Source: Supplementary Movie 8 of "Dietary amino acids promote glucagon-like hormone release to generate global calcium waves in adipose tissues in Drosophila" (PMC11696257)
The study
The authors film calcium in the fat body, the fly equivalent of liver and adipose tissue, in larvae and adults, and test what the glucagon-like hormone AKH and gap junctions do in it.

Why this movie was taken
It examines the fat body inside living adults. Adult females were starved for about 30 min, fixed alive to a support and imaged from the ventral side of the abdomen by stereo fluorescence microscopy. Lpp>GCaMP5G puts the calcium sensor GCaMP5G in the fat body (brighter when calcium rises); intensity is shown on a linear colour scale, from dark blue (low) through red to yellow and white (high). Three panels, left to right: Luc-i (control RNAi), Inx2-i (RNAi against the gap junction protein Inx2) and AkhR-null (mutant for the AKH receptor). The clock, read as min:s, runs from 00:00 to 07:25, 90 frames, about 5 s apart. Scale bar 500 µm in the matching figure.

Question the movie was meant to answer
What does calcium do over time and space in the adult fat body, and does it differ between the three genotypes?

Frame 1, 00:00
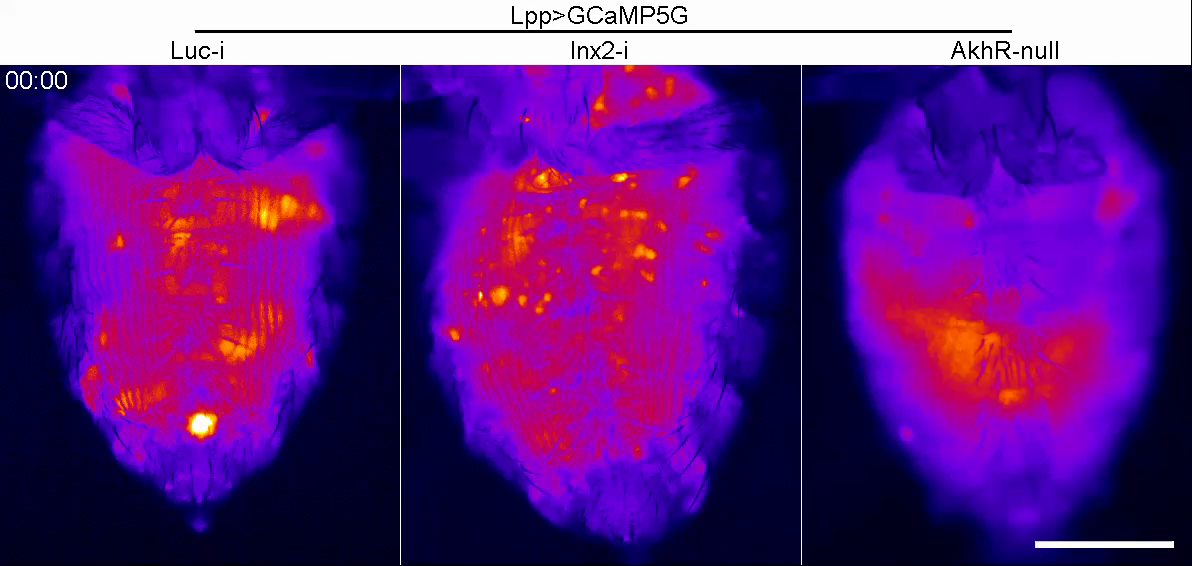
The adult fat body is a layer of large adipocytes under the abdominal cuticle, bathed in hemolymph, that stores lipid and glycogen and releases fuel when food is short. In fasting flies, neuroendocrine cells of the corpora cardiaca secrete AKH. Other work shows that its receptor on fat cells, AkhR, raises calcium, probably through IP3 and store release, and promotes fuel mobilisation. Innexin-2 gap junctions could pass calcium or IP3 to neighbouring cells. The experiment therefore removes either the hormone input (AkhR-null) or the coupling (Inx2-i).

After the short fast, calcium is already uneven. In the control, GCaMP is high in several separate patches 100–200 µm across, large enough to hold several adipocytes, as if neighbours are active together; the stripes across them are probably shading by overlying cuticle folds or muscle. One saturated spot near the posterior tip could be very active fat cells or a non-fat source. With Inx2 reduced, the high-calcium sites are many, small and scattered, some close to single-cell size, which fits cells firing alone. The AkhR mutant shows mainly a broad, soft-edged glow in the mid-to-posterior abdomen, which could be resting sensor signal or gut autofluorescence, plus a few faint cell-sized spots near the front. One frame cannot separate activity from steady brightness; only change over time will.

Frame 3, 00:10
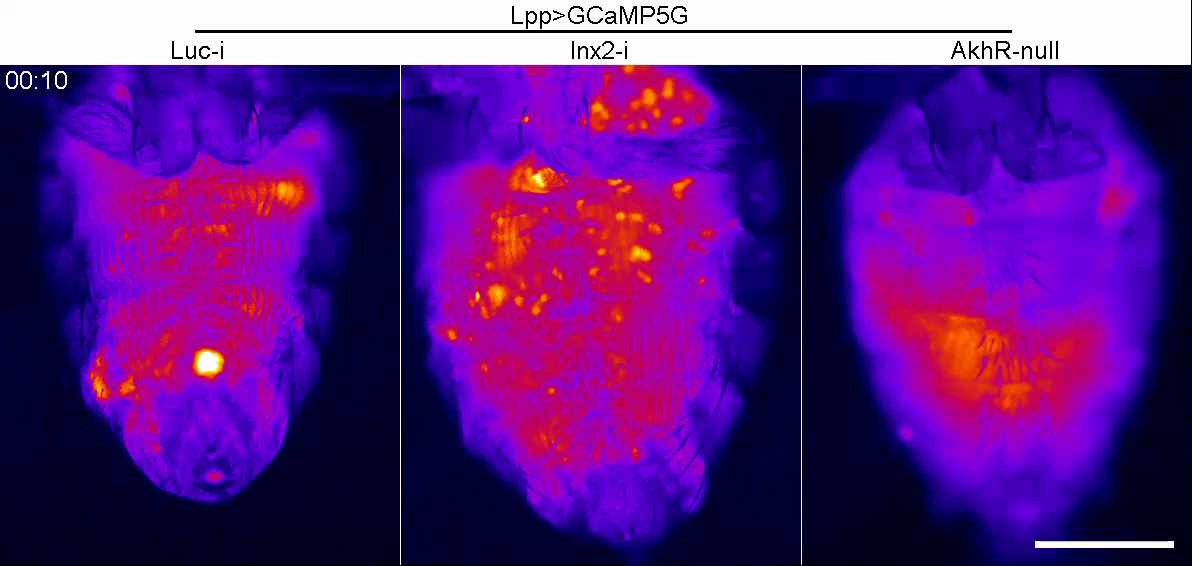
The control fly contracts its abdomen between 00:05 and 00:10: the segments shorten and the tip curls ventrally, presumably through its body-wall muscles. Several fat patches look dimmer afterward, especially near the midline and in the mid-abdomen, while the anterior lateral patch persists. Calcium may be falling in those adipocytes, but tissue displaced under folded cuticle would look similar. The stripes bend with the body wall, supporting shading by overlying structures. The saturated posterior spot moves forward with the tissue and stays saturated, so it shows no sign of pulsing.

With Inx2 reduced, most small abdominal sites stay high in the same places for 10 s, so individual events, if they are events, last longer than that. An anterior midline site brightens, and more cell-sized spots appear in the body region in front of the abdomen, though movement there could have exposed them.

The AkhR mutant's glow is unchanged, which fits a steady background but is too brief to establish silence.

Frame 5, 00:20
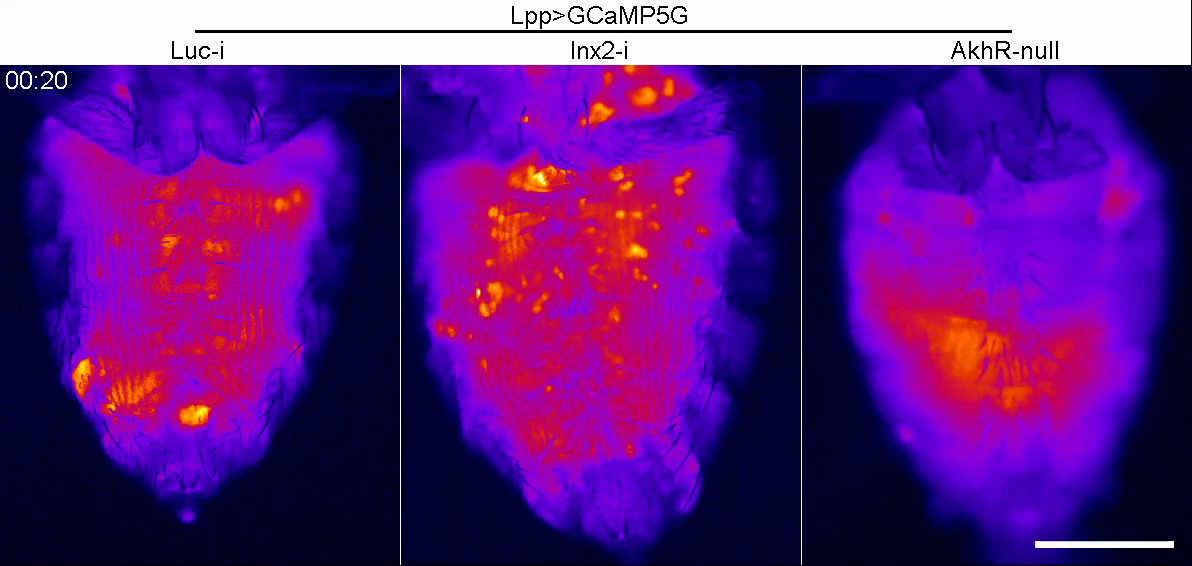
The control fly relaxes its abdomen by 00:15, and the re-extended tissue helps separate movement from calcium. The paired midline patches reappear as the folds open, so their earlier dimming was probably at least partly mechanical. The anterior lateral patch, by contrast, fades to two small spots by 00:20, and the posterior spot drops out of saturation. Both keep dimming after most of the extension is over, which fits calcium being cleared over 5–10 s, probably by pumping into stores or out of the cells. This revises the earlier view that the posterior spot is steady, although tilt or depth could still contribute. Two posterolateral patches stand out more clearly, through rising calcium or unfolding.

With Inx2 reduced, most small abdominal sites stay high in place, but some cells are already switching. On one flank a cell-sized site begins to fade while another, about 80 µm tailward, lights up between 00:10 and 00:20; a further site brightens in the anterior abdomen. These are real transients, and the flank pair could be weak residual coupling or two cells firing independently. Spots in front of the abdomen shift with body movement. The AkhR mutant's glow is still unchanged, further favouring static background.

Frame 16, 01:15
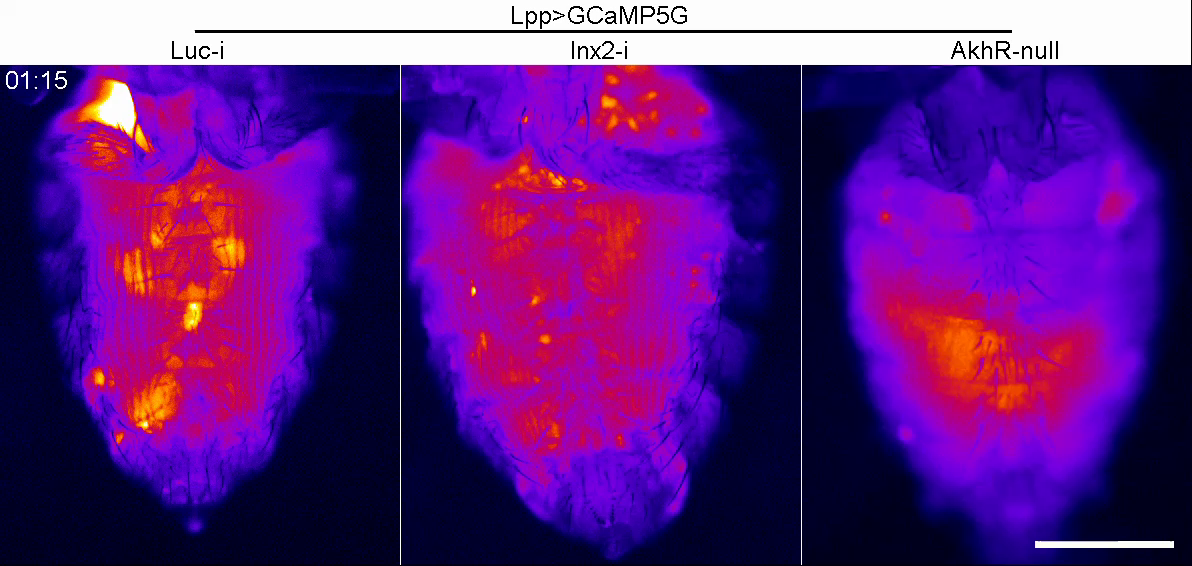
Calcium activity in the control fat body moves between groups of adipocytes: some shut down while others switch on. The posterior midline spot is gone by 00:40 and the anterior lateral spots fade soon after, confirming that both were transient. Meanwhile paired lateral patches rise in the mid-anterior abdomen from about 00:30; the one nearer the anterior spots broadens away from the midline, and its partner keeps widening to 01:15. A thin oblique streak grows into a bright midline spot from 00:50. Such slow, local spread would suit IP3 or calcium passing through gap junctions, though repeated body shifts blur its path. An intense signal appears at the leg base by 00:55, but the leg moves then too and may have uncovered it.

With Inx2 reduced, the many sites active at the start give way to far fewer by 01:15. Individual cells stay high for roughly half a minute, then clear. On one flank, separate cell-sized sites light up successively tailward, reaching about 190 µm by 00:40, as the first ones fade. Each stays small, so this could be weak residual coupling or independent firing; no continuous territory forms. Loss of Inx2 seems to limit sharing, not initiation.

The AkhR mutant's broad glow is steady, but it is not silent. A cell-sized spot about 35 µm across at the anterior flank roughly doubles its contrast by 00:55 and stays bright. Its rise begins before the leg moves at 00:35, so a slow AkhR-independent calcium rise is likely, although leg movement may add to it.

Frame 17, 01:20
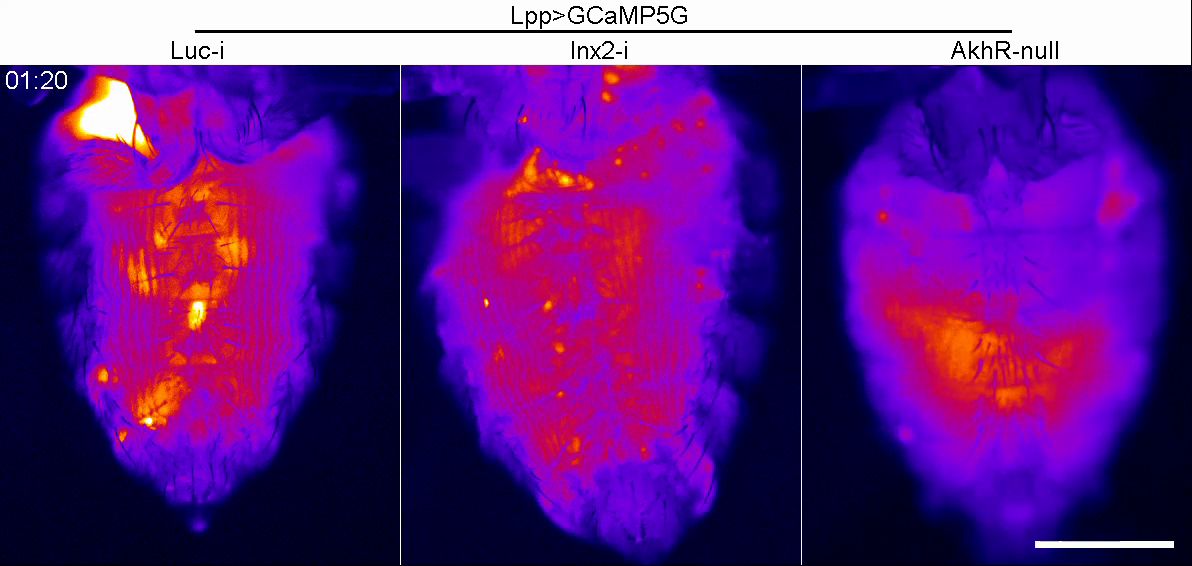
Over these 5 s the Inx2-reduced fly swings its abdomen sideways, which offers a useful test: its cell-sized signals travel with the tissue. The lateral spot and the row near the midline keep their arrangement and stay confined, so they belong to fixed cells or small cell groups and not to a wave crossing the fat body. One posterolateral spot dims while its neighbours persist, and a small spot near the midline brightens slightly. This fits cells running independent calcium cycles, though tilt could contribute. The spots in front of the abdomen rearrange with the leg and body movement, so their change says little about calcium.

In the control, where the abdomen barely moves, the midline spot and a focus at the edge of the posterolateral patch brighten slightly, while the anterior lateral patch narrows. The leg-base signal saturates over a larger area, perhaps through rising calcium, but exposure remains possible. The AkhR mutant is unchanged.

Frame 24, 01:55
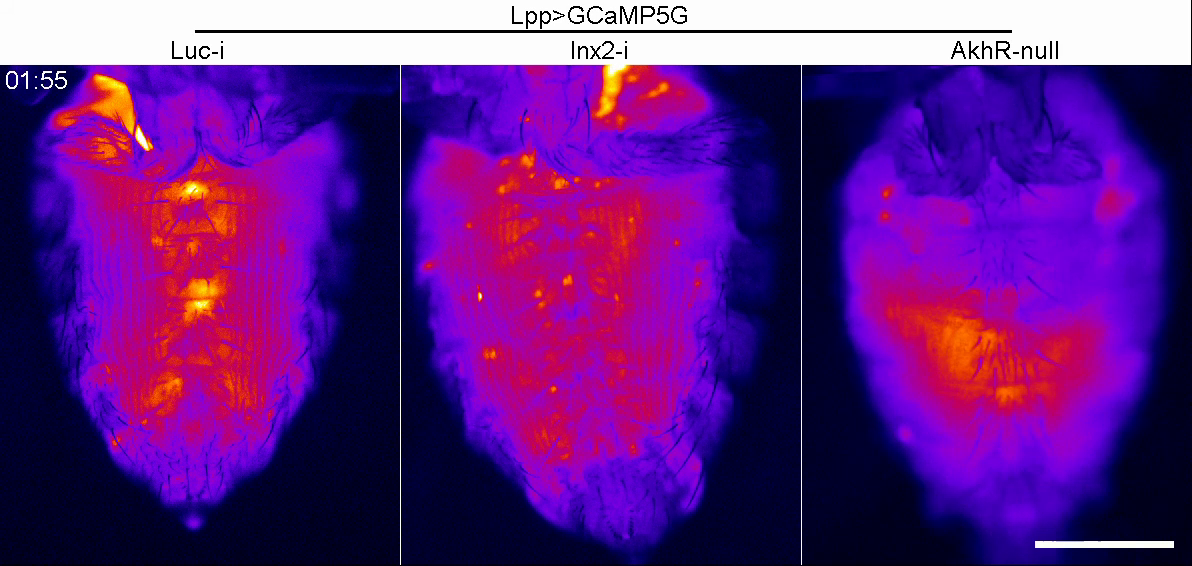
Control adipocytes hand activity on in groups again. The paired lateral patches of the mid-anterior abdomen fade together, largely gone by 01:45, while nearby tissue hardly moves, so this is probably calcium clearance. Meanwhile the central midline spot broadens sideways and forward, a second midline focus brightens near the front of the abdomen, and the posterolateral patch fades as its opposite partner rises. Local spread fits coupled cells, but similar timing on both sides could also reflect a shared hormone signal. The leg-base signal falls out of saturation from 01:45, before its clearest shape change, so calcium may be falling there too.

With Inx2 reduced, individual spots turn over: one near the midline fades while others nearby brighten, and a posterolateral pair strengthens by 01:40. None visibly recruits its surroundings. The sharp lateral spot persists throughout, so signal duration varies widely.

The AkhR mutant's broad glow stays steady, but a second anterior flank spot, just ahead of the first and faint from the start, gains about fourfold in contrast between 01:20 and 01:55. It keeps climbing after the leg stops at 01:45, so exposure alone does not explain it. At about 35 µm it is roughly one cell wide and its surroundings do not follow. Some cells probably still raise calcium, slowly and alone, without AkhR.

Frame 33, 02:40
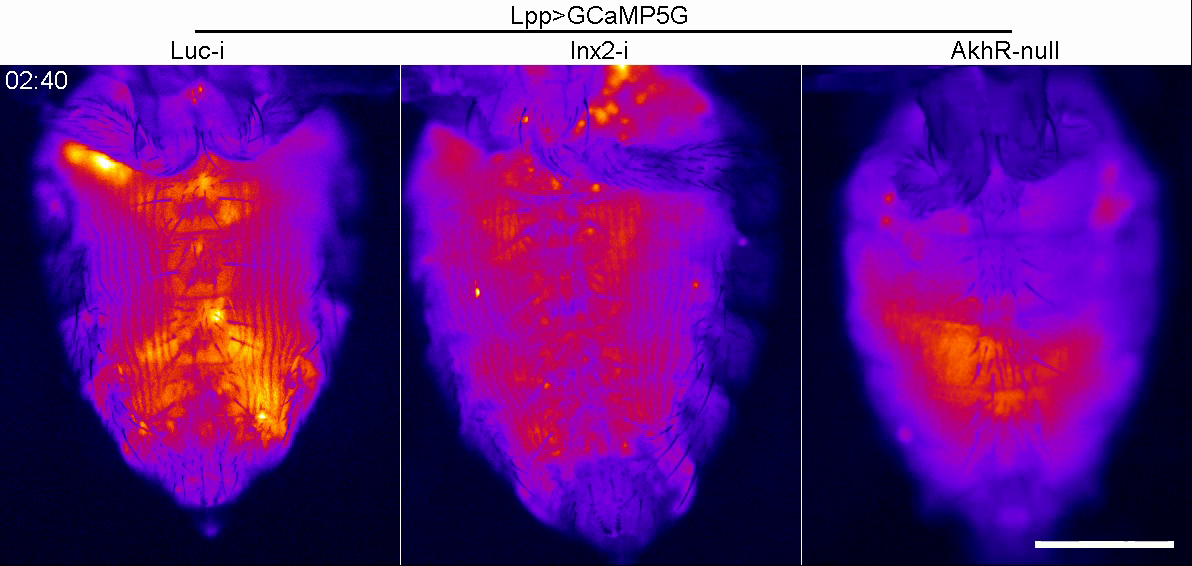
Control adipocytes now activate as a connected territory rather than as separate patches. From about 02:10 calcium rises along one posterolateral side, and by 02:25–02:40 oblique bands on both sides link it to the midline focus. One side is far stronger and ends in a near-saturated focus about 400 µm away. Meanwhile the anterior half of that midline focus and the focus at the front of the abdomen fade, so activity shifts tailward. Gradual growth over tens of seconds with little abdominal movement fits IP3 or calcium relayed between coupled cells. The asymmetry argues against a uniform hormone pulse alone, though AKH may set excitability. The leg-base signal dims while the leg is still, then a bright strip appears as it moves by 02:30, probably exposed.

With Inx2 reduced, most remaining abdominal spots, including the posterolateral pair, fade without passing activity on; the lateral spot persists.

The AkhR mutant's broad glow stays steady. Its two anterior flank spots vanish at 02:30 and return within 5 s as the body moves, so that brief loss is mechanical. The spot that had been rising peaks at about 02:00, holds for some 20 s and has clearly begun to dim by 02:40, the course of a slow transient confined to about one cell.

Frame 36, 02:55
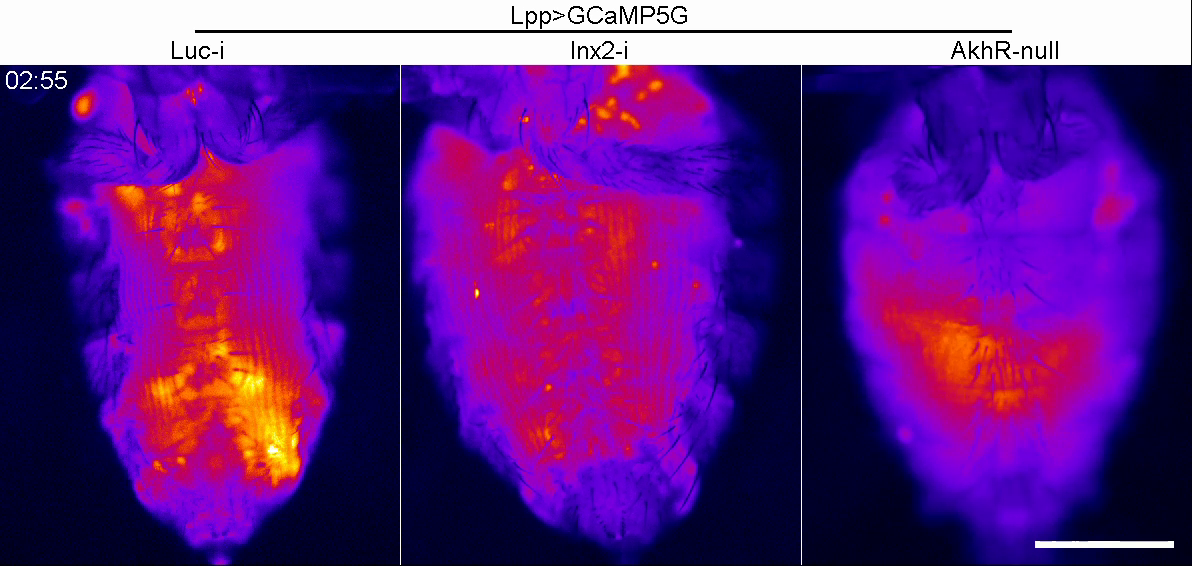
Calcium activity in the control fat body keeps moving outward and tailward from the midline. The stronger posterolateral band brightens along its length, first most clearly in the part nearest the midline by 02:50. By 02:55 its two bright regions form a nearly continuous territory ending in a larger saturated focus. The midline focus holds until about 02:50, then fades, so cells there may be clearing calcium while cells farther out remain active, as expected if IP3 or calcium is relayed through gap junctions. The abdomen extends and narrows at 02:55, which may exaggerate the final change, but the band was already rising. The weaker side gains little. The leg-base strip vanishes, and an anterior lateral patch appears, as the leg moves, so neither is secure calcium evidence.

With Inx2 reduced, a new cell-sized lateral spot switches on by 02:50 and stays confined, again showing initiation without spread. Two broader anterior patches brighten modestly, perhaps through residual coupling or leg-driven shifts. The AkhR mutant's glow is steady, while the foremost anterior flank spot keeps dimming with the leg still, so that one-cell transient is being cleared slowly, over most of a minute.

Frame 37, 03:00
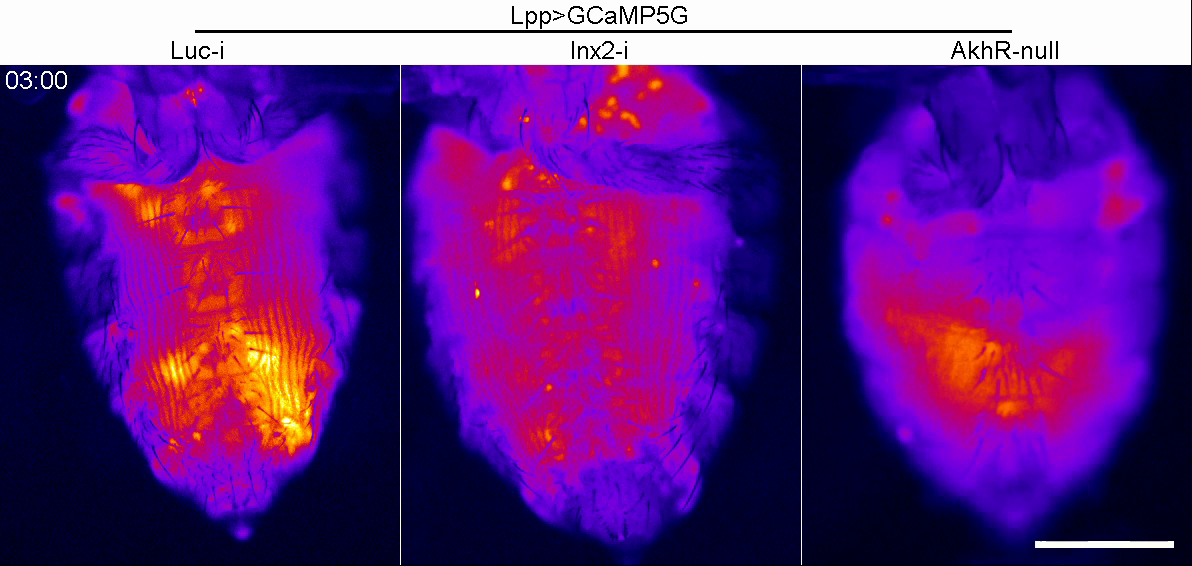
The control fat body keeps its posterior territory active on both sides of the midline, and the weaker side now seems to be catching up. Its lateral patch brightens to near saturation, while on the stronger side the part nearest the midline brightens and the far posterolateral focus stays saturated. Calcium is probably still rising in adipocytes at both inner ends, but the abdomen also shortens and its bristles come into sharper focus, so compression or focus could add to the gain. Those effects alone explain it less easily, because the midline focus between the two sides does not brighten and tissue just behind the weaker patch changes little. Delayed recruitment fits relay through gap junctions, though a shared hormone input acting on unequally excitable cells remains possible.

With Inx2 reduced, the cell-sized spots, including the new lateral one, stay on and confined for these 5 s. The AkhR mutant's glow holds its shape through a slight body movement, with no new focus.

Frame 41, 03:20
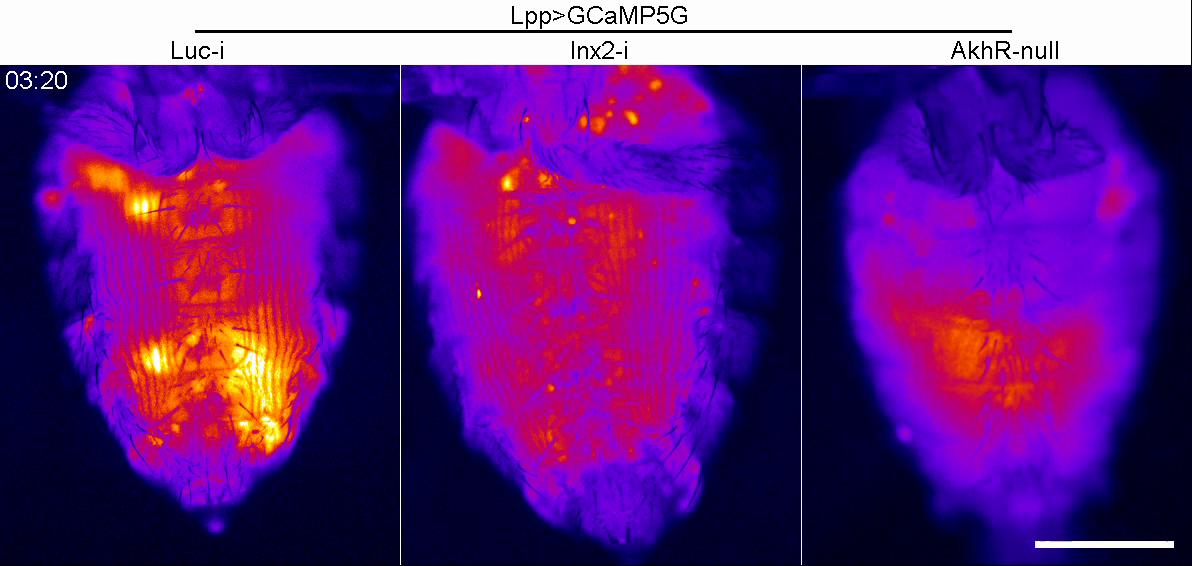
Control adipocytes are now active in two distant territories, and the anterior one gives the clearer sign of handover. Leg movement by 03:05 exposes an elongated signal at the front corner of the abdomen, so its appearance proves little. The leg then stays nearly still while this signal dims and the patch about 150–200 µm inward and tailward climbs to saturation by 03:20. That fits relay of IP3 or calcium through gap junctions, although separately timed hormone responses remain possible. Posteriorly, the stronger side fills in near the midline and around its far focus, whereas the opposite patch stays saturated but compact, so recruitment there has not extended far. Such high calcium lasting 20 s suggests that release is outpacing clearance.

With Inx2 reduced, the lateral spot that appeared at 02:50 fades without spreading, an anterior spot brightens and a small new one appears near the midline: local turnover again.

The AkhR mutant extends its abdominal tip at 03:05; its glow shifts with that movement, then holds, without a local pulse.

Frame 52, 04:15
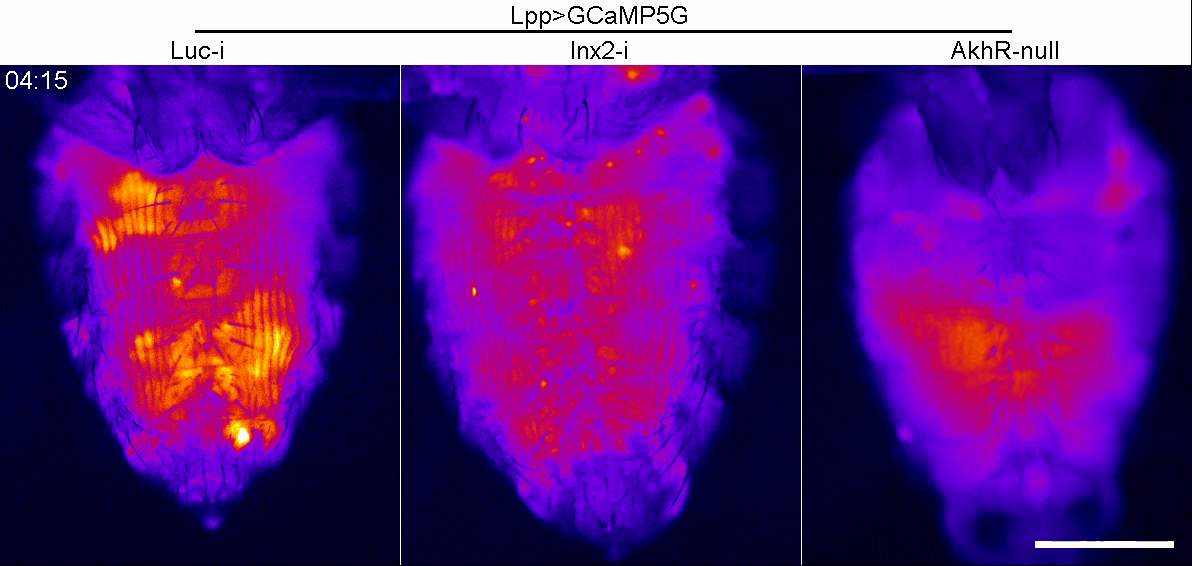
Control adipocytes pass activity along while the cells that fired first clear calcium. The abdomen barely moves, so this is unlikely to be mechanical. At the front, the saturated patch dims from about 03:40 as a small lateral, tailward focus appears by 03:50 and broadens into a band by 04:15. In the posterior territory, foci on both sides lose saturation and leave a moderate, more even signal across the midline. On the stronger side, activity shifts to the inner edge by 03:40, then fades there. Near the tip, the inner focus saturates while its lateral neighbour declines. Edges rising as cores fall suggests IP3 or calcium relayed through gap junctions, with recovery behind the front.

With Inx2 reduced, the anterior spot fades and one beside the midline brightens by 04:15, without visible spread; the row at the front is uncovered by the leg. The sharp lateral spot has now persisted for minutes, so it may not be a calcium event.

The AkhR mutant moves its legs and abdominal tip by 04:15, but its glow shows no local pulse.

